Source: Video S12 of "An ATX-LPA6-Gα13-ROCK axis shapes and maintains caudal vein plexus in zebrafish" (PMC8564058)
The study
The authors use zebrafish embryos to test what autotaxin (ATX), a secreted enzyme that makes the lipid LPA, and LPA signalling do in the caudal vein plexus, a network of fine veins in the tail region.

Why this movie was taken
The authors add the ATX inhibitor ONO-8430506 at 36 hours post fertilization, when the plexus has already formed. Others had reported that reduced blood flow affects formation of this plexus, so blood flow was filmed before treatment (Video S11) and 20 min after it (this movie). One whole embryo is seen from the side in transmitted light, in a single panel, head to the left. There is no fluorescent marker. The embryo is probably wild type, about 36 hours old; the genotype is not stated for this movie. Frame interval, scale and playback speed are not given, and no clock is printed.

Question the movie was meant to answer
What is blood flow like in the embryo 20 min after the ATX inhibitor is added?

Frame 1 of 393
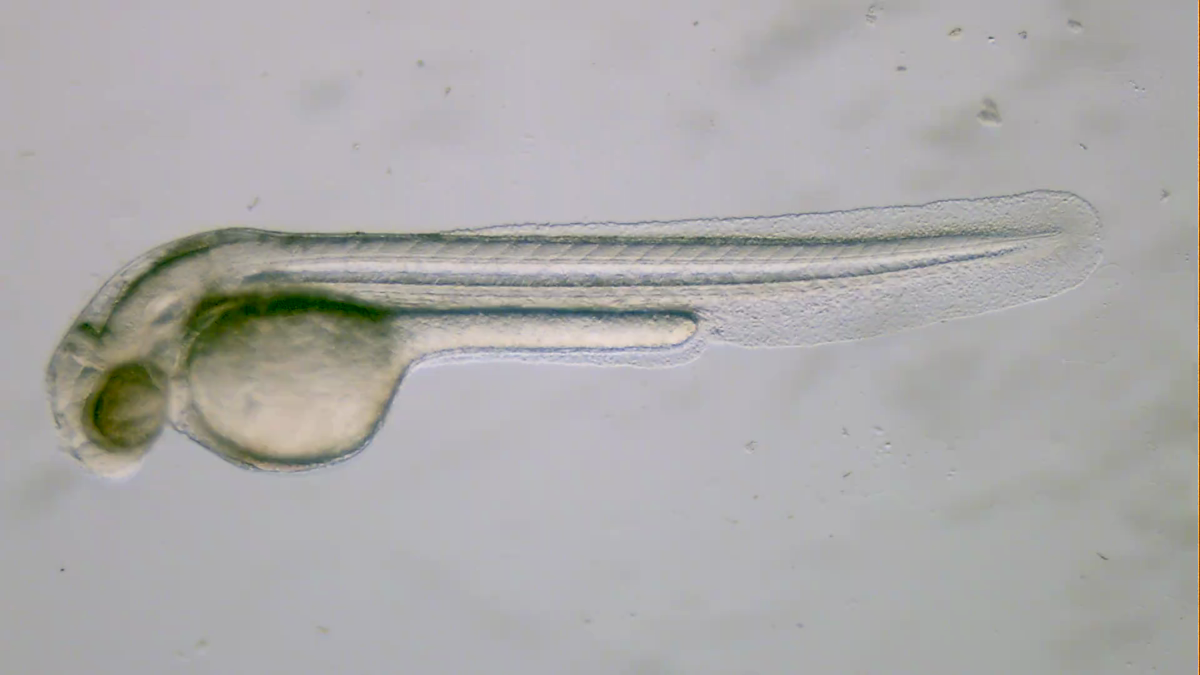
The embryo is an intact, transparent animal whose young circulation can be followed through unstained blood cells. At about 36 hours, from what is known of zebrafish, the heart lies between head and yolk and pumps blood into the dorsal aorta beneath the notochord. In the tail, blood turns back into the caudal vein plexus, a mesh of venous channels below the artery, then returns through the cardinal veins and across the yolk to the heart.

Autotaxin makes LPA from lysophosphatidylcholine, and LPA acts on cells through G-protein-coupled receptors. ONO-8430506 blocks that step. The test is whether, 20 minutes later, flow is still present. If it is, plexus defects seen with the drug are harder to blame on an early loss of flow.

The embryo looks generally healthy: its trunk is straight, chevron-shaped somites flank a clear notochord, the fin fold is smooth-edged, and yolk ball and extension are intact, without obvious swelling around the heart. The retina is only lightly pigmented and the body nearly clear, possibly from a pigment blocker. A faint tint along the lower yolk margin may be blood cells returning to the heart. One still frame cannot show whether the heart beats or blood moves; that needs displacement between frames.

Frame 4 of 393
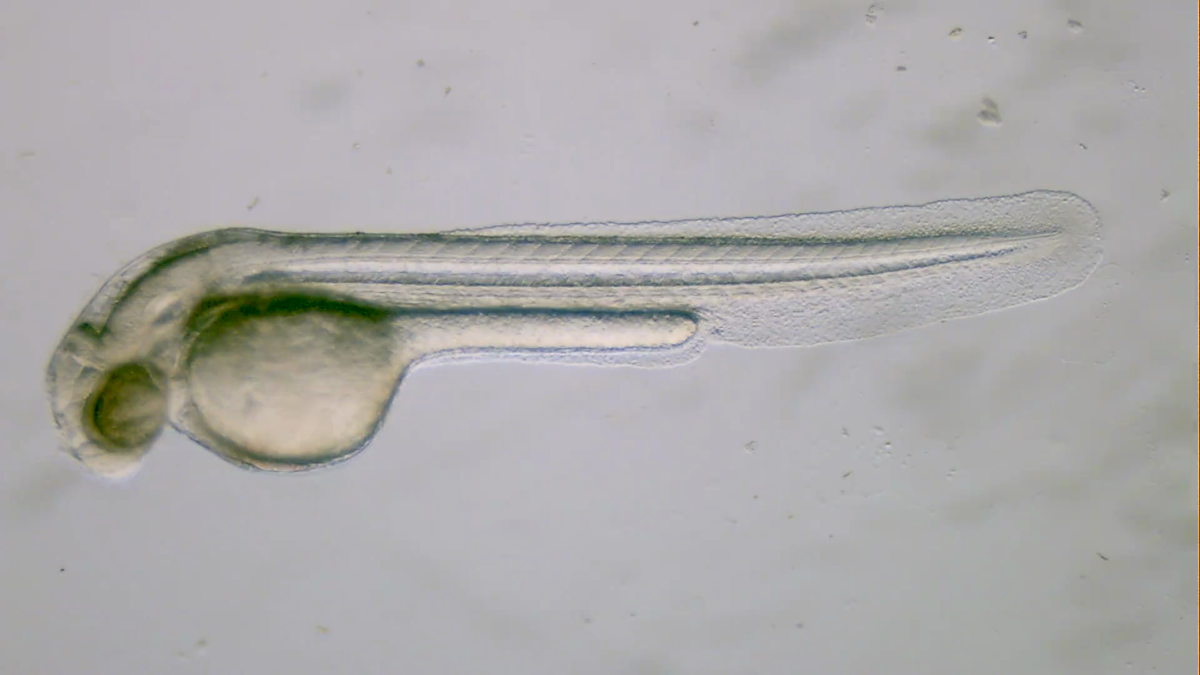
The embryo's blood already appears to be moving. Below the tail artery, small refractile specks, probably blood cells, change place from frame to frame in the main channel of the caudal vein plexus and shift mostly headward, as returning venous blood should. In the aorta the shift is weaker and mostly tailward. The trunk muscles, notochord and fin fold stay still, so this is movement inside vessels and not a body twitch.

Between eye and yolk, the edge of a heart chamber draws back toward the yolk and leaves paler space next to the eye, which fits part of a contraction. Zebrafish hearts at this age typically beat about two to three times a second, so if the movie runs near video rate, four frames cover only a fraction of one beat. They show that a beat is probably under way and that tail flow is present, but give no rate and only a rough direction.

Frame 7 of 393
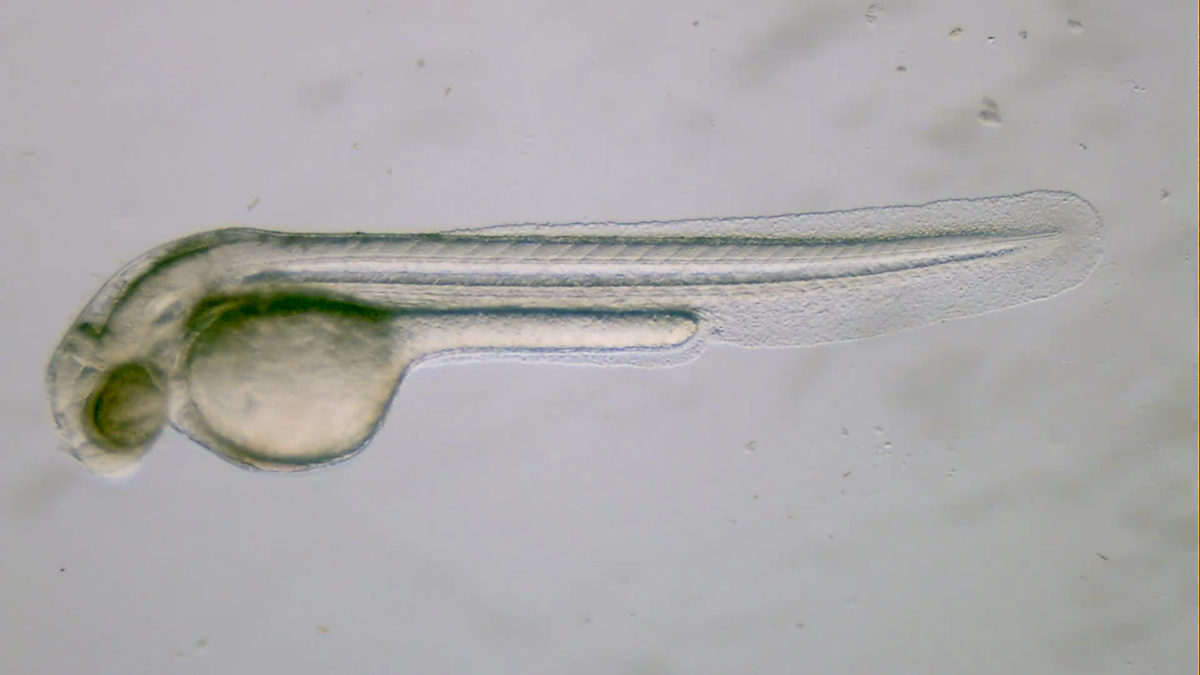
The caudal vein plexus is carrying blood 20 minutes after the autotaxin inhibitor. A single dark cell enters view in one of its upper channels at about frame 5 and moves steadily headward through frame 7, by roughly 0.2% of body length per frame, while other specks move the same way along the lower channel. Cells in the aorta above shift tailward. Opposite directions in neighbouring vessels are what a closed circuit should give, and neither drift nor flicker would produce them.

The heart chamber between eye and yolk stays drawn back toward the yolk, so these frames probably fall between emptying and refilling. The body and fin fold do not move. The tint on the lower yolk margin, where returning blood would cross the yolk, persists, but in four frames I cannot follow its cells with confidence.

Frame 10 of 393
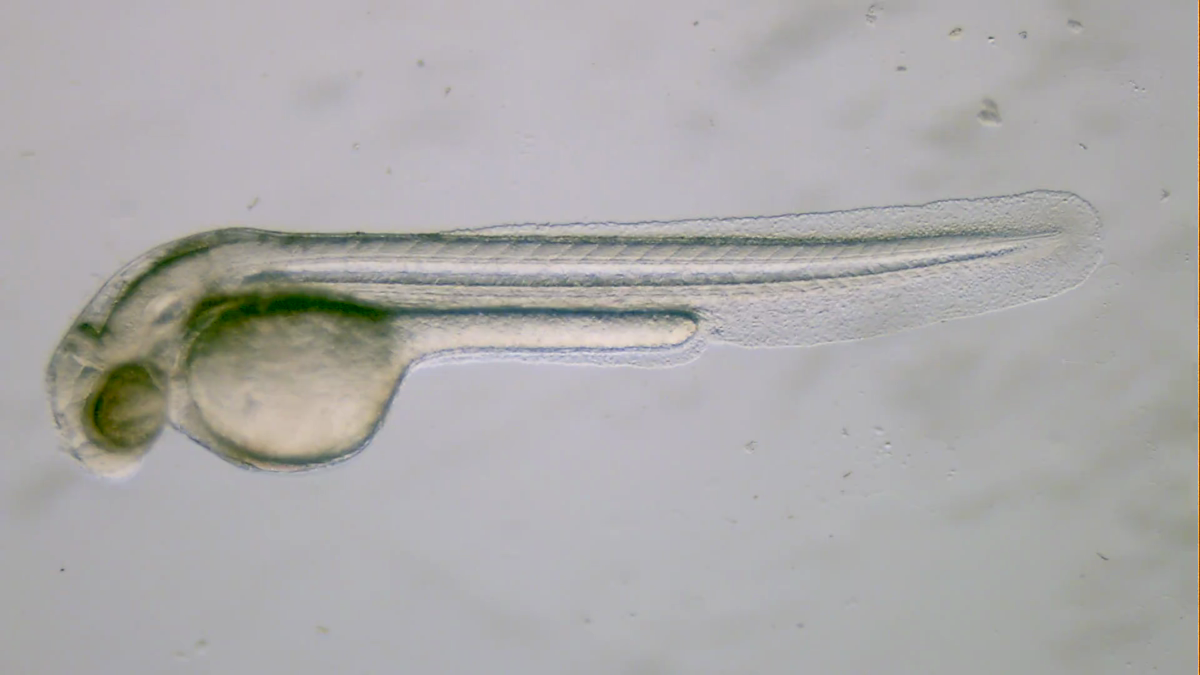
The heart chamber between eye and yolk begins to refill. Its shadow spreads back toward the eye after staying drawn toward the yolk, so what I see is a wall moving and a space closing, as a filling chamber would produce. In the tail, the dark cell in the upper plexus channel continues headward through frame 10 at about the same pace, and neighbouring cells follow the same direction. Flow in the plexus therefore does not stop between contractions, at least over these frames.

The tint stays at the same place on the lower yolk margin, which fits what is known of the vessel there. At this age the common cardinal vein is a broad, shallow channel spread over the yolk surface, so its blood cells are probably visible best at the rim, where the view passes through the sheet edge-on. A steady tint fits a stream in which arriving cells replace departing ones.

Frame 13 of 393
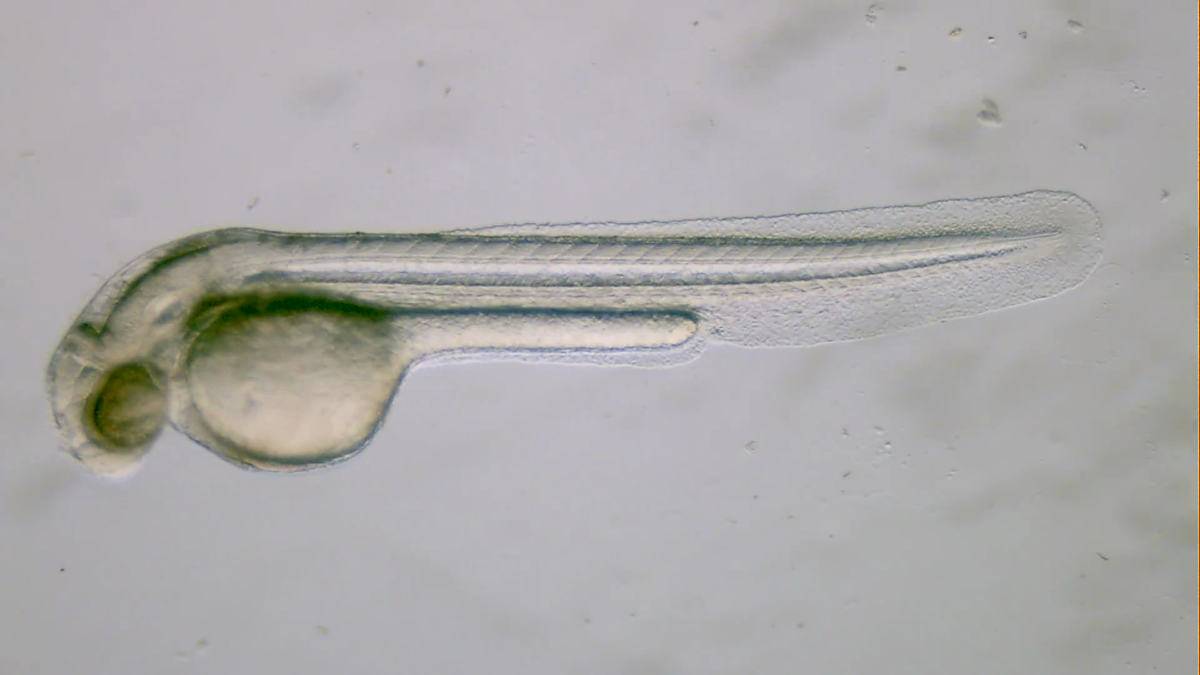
The heart completes about one beat across frames 1 to 13. The chamber between eye and yolk is fullest near frame 11, when its shadow closes the pale space beside the eye, and by frame 13 it is drawing back again. Blood cells now show direction at several points of the circuit: tailward in the aorta, headward in the plexus and the cardinal vein, and toward the heart along the lower yolk margin, where the tint had so far shown only that blood was present.

This direct evidence matters because a healthy look could not have settled the question. Zebrafish embryos at this age get enough oxygen through the skin to survive several days without circulation (PMC7554775), and the fluid swelling that often follows poor flow would probably need longer than 20 minutes to appear. Normal anatomy argues against gross toxicity of the autotaxin inhibitor; the moving cells argue against a loss of flow.

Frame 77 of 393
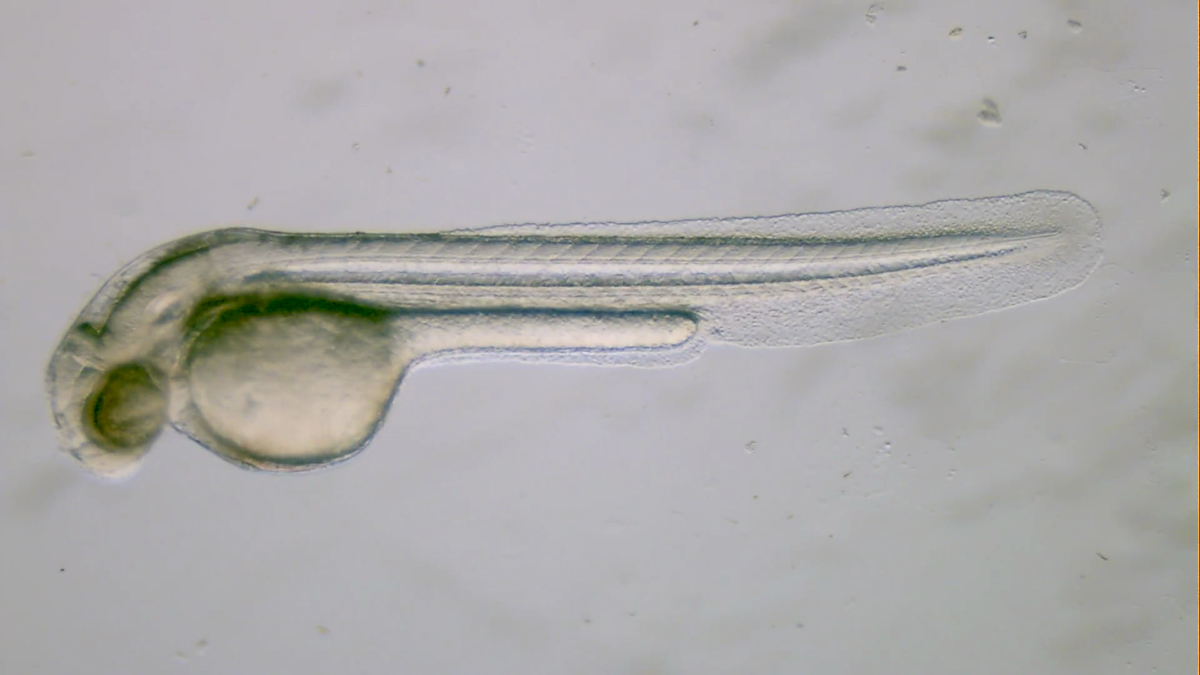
The embryo's heart beats regularly, five times in these 64 frames and once every 12 to 13 frames. If the movie runs near ordinary video rate, which is not stated, that is 2.0 to 2.4 beats per second, as expected at this age. The chamber, probably the ventricle, closes the space beside the eye when full, draws back toward the yolk, and then refills.

Blood flows around the whole circuit. Cells run tailward in the aorta to near the tail tip, turn there, return headward through the channels of the caudal vein plexus and the cardinal vein, and creep along the lower yolk margin toward the heart. In the tail they advance by roughly 0.2 to 0.3% of body length per frame. Aortic cells are easiest to follow while the chamber refills, when they drift slowly. They become hard to trace after it starts to empty, probably because each ejection speeds them up. The yolk tint neither clears nor pools, and no muscle twitches.

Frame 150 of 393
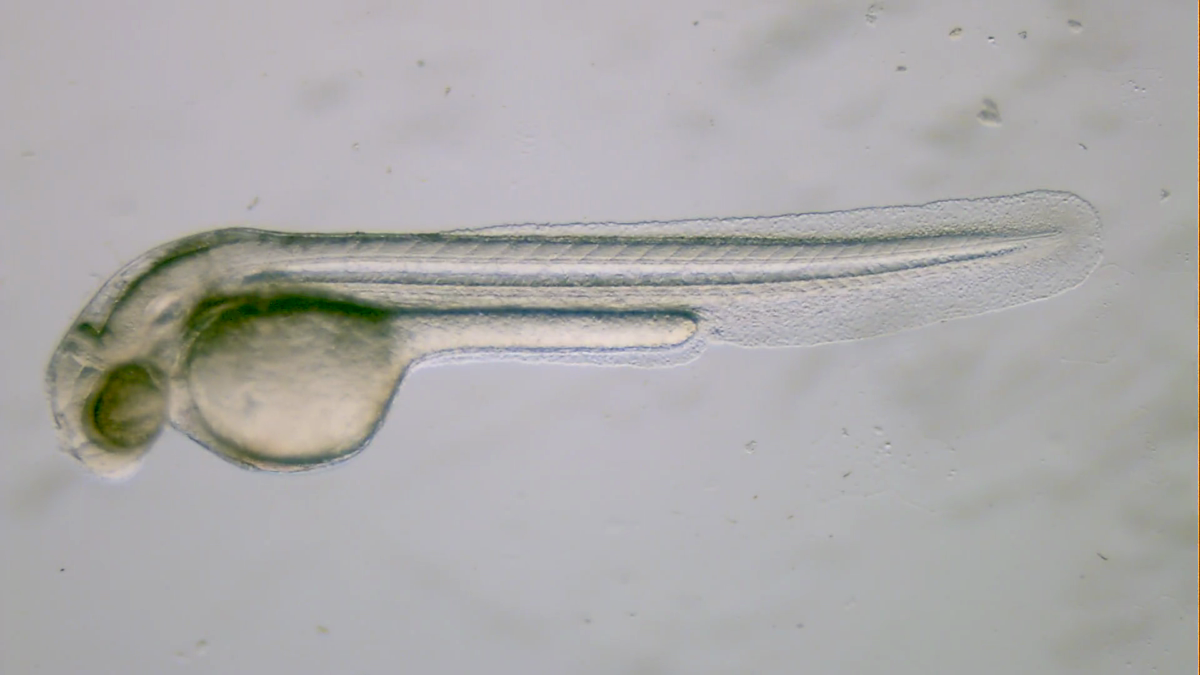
The embryo's circulation continues unchanged. The heart beats six more times at the same interval, and blood cells still run tailward in the aorta and headward in the caudal vein plexus and cardinal vein. The yolk-margin stream still moves toward the heart. The heart region has not swollen and the trunk has not twitched.

A steady beat makes biological sense, because the embryonic heart is paced by its own inflow-tract muscle cells and probably needs no minute-by-minute LPA signal. The drug can act this fast: in rats, ONO-8430506 blocked nearly all plasma autotaxin activity within 20 minutes at higher doses and relaxed the urethra, yet doses up to 3 mg/kg left mean blood pressure unchanged (PMC3991570). If it acts similarly here, 20 minutes would be long enough to expose a rapid effect on heart or vessels, but LPA is not measured in this movie.

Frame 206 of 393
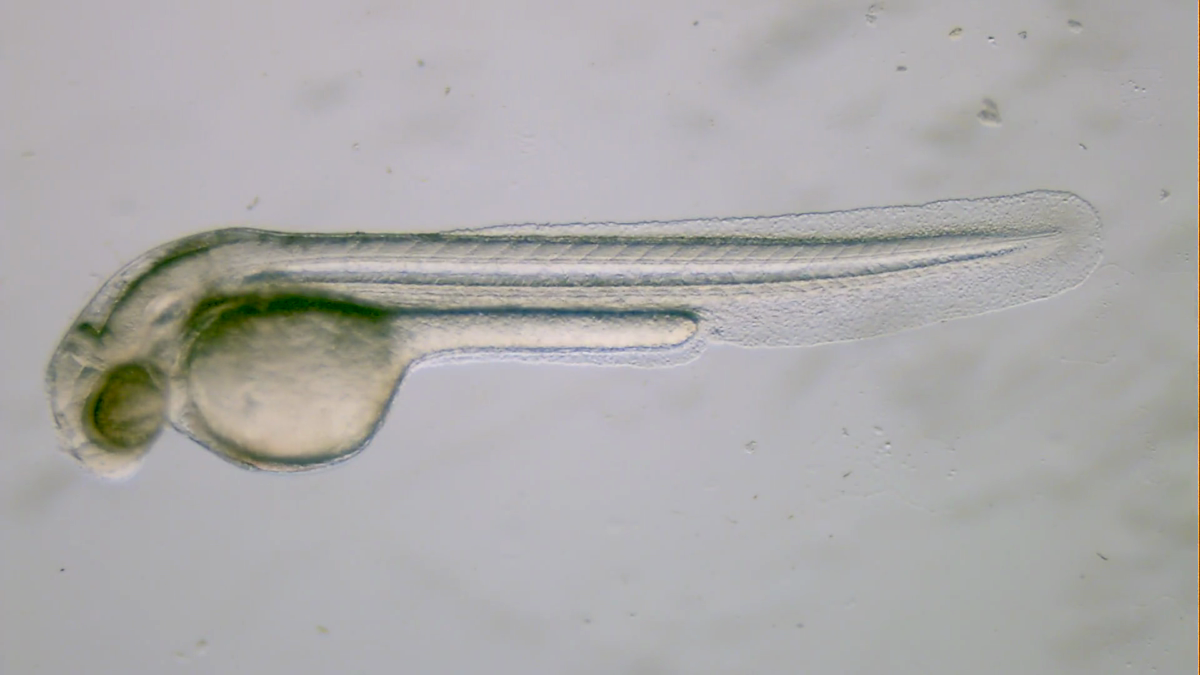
Blood flow through the tail itself persists, not only return from the head. This distinction matters because the common cardinal vein is known to collect blood from both head and tail, so a stream at the yolk margin could be kept up by the head alone. Here cells move headward below the tail artery in at least two parallel channels of the caudal vein plexus, an upper and a lower one, which split and rejoin around small islands that carry no moving cells. They advance by about 0.2% of body length per frame in both.

The plexus is therefore still perfused as a network after autotaxin inhibition, with no sign that one channel has closed and forced blood into another. The heart beats four to five more times without slowing, aortic cells still run tailward, and the heart region and trunk keep their form.

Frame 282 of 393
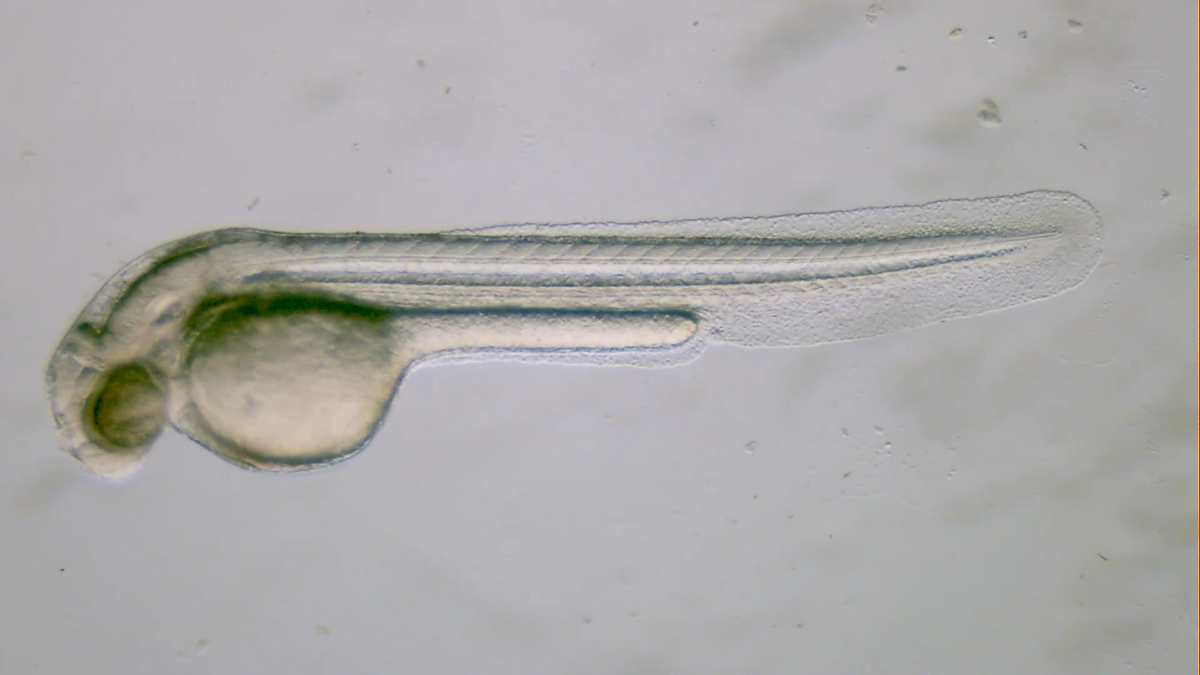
The embryo's circulation shows no lasting change: six more beats pass at the same interval, and cells keep their directions in aorta, plexus and cardinal vein. The steadiness covers only seconds if the movie runs near video rate, so a change during the preceding 20 minutes has to be judged against the film taken before treatment. That film shows what seems to be the same embryo, with almost the same perfused plexus channels. Its heart beats once every 11.5 frames, against 12.5 here, so if both run at one frame rate, the heart is now about 8% slower.

The early time point makes sense, because altered flow can itself change the plexus. In other embryos, slowing the blood from 30 to 72 hours left more loops in the caudal vein (PMC8318303). Flow is therefore best checked before the plexus changes shape, when cause and consequence can still be separated.

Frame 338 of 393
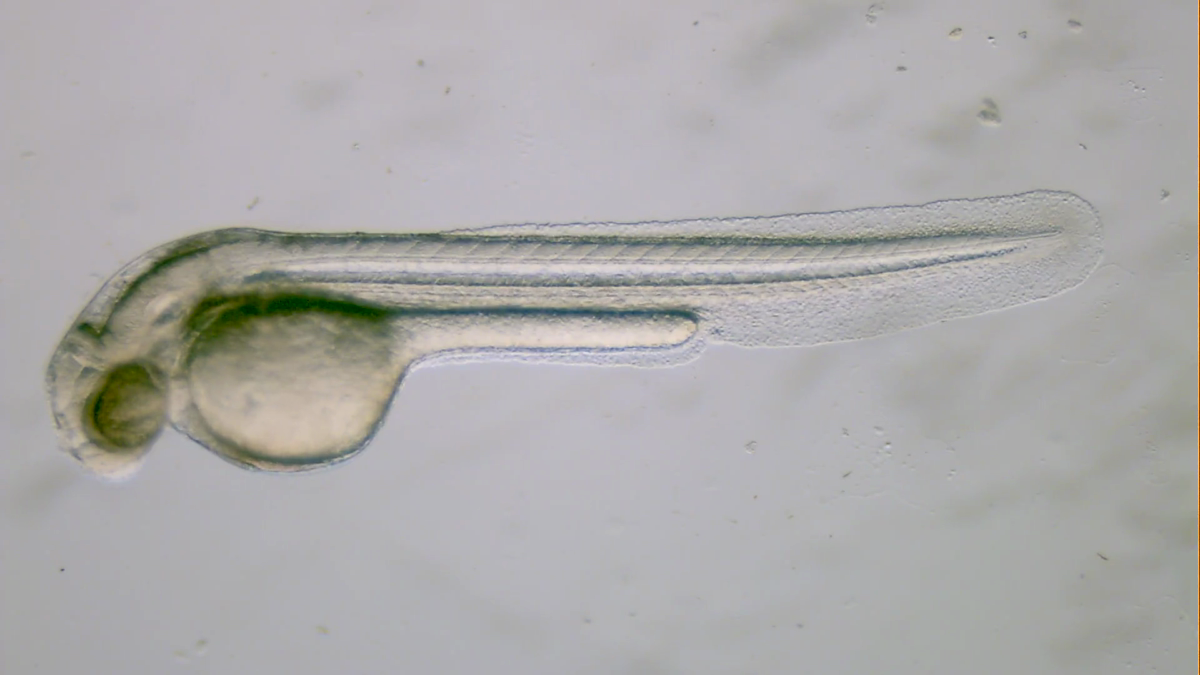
The embryo's circulation continues without a lasting change: the heart beats about five more times, aortic cells run tailward, and plexus and cardinal vein carry cells headward. The arterial pulse is largely lost on the way. Movement of cells in the tail aorta rises and falls with the beat, whereas in the plexus it is much more even. The likely reasons are the elastic yielding of the vessels and the many parallel channels, which spread each ejected volume.

The tint at the yolk margin probably comes from haemoglobin in primitive red cells, which are known to circulate at this age. It shows where light crosses many cells, as at the edge of the broad yolk vein. The narrow plexus channels hold few cells in the light path, so they show little tint. Their cells are instead visible because each one bends light as it passes. The lack of tint there after autotaxin inhibition therefore does not mean empty vessels.

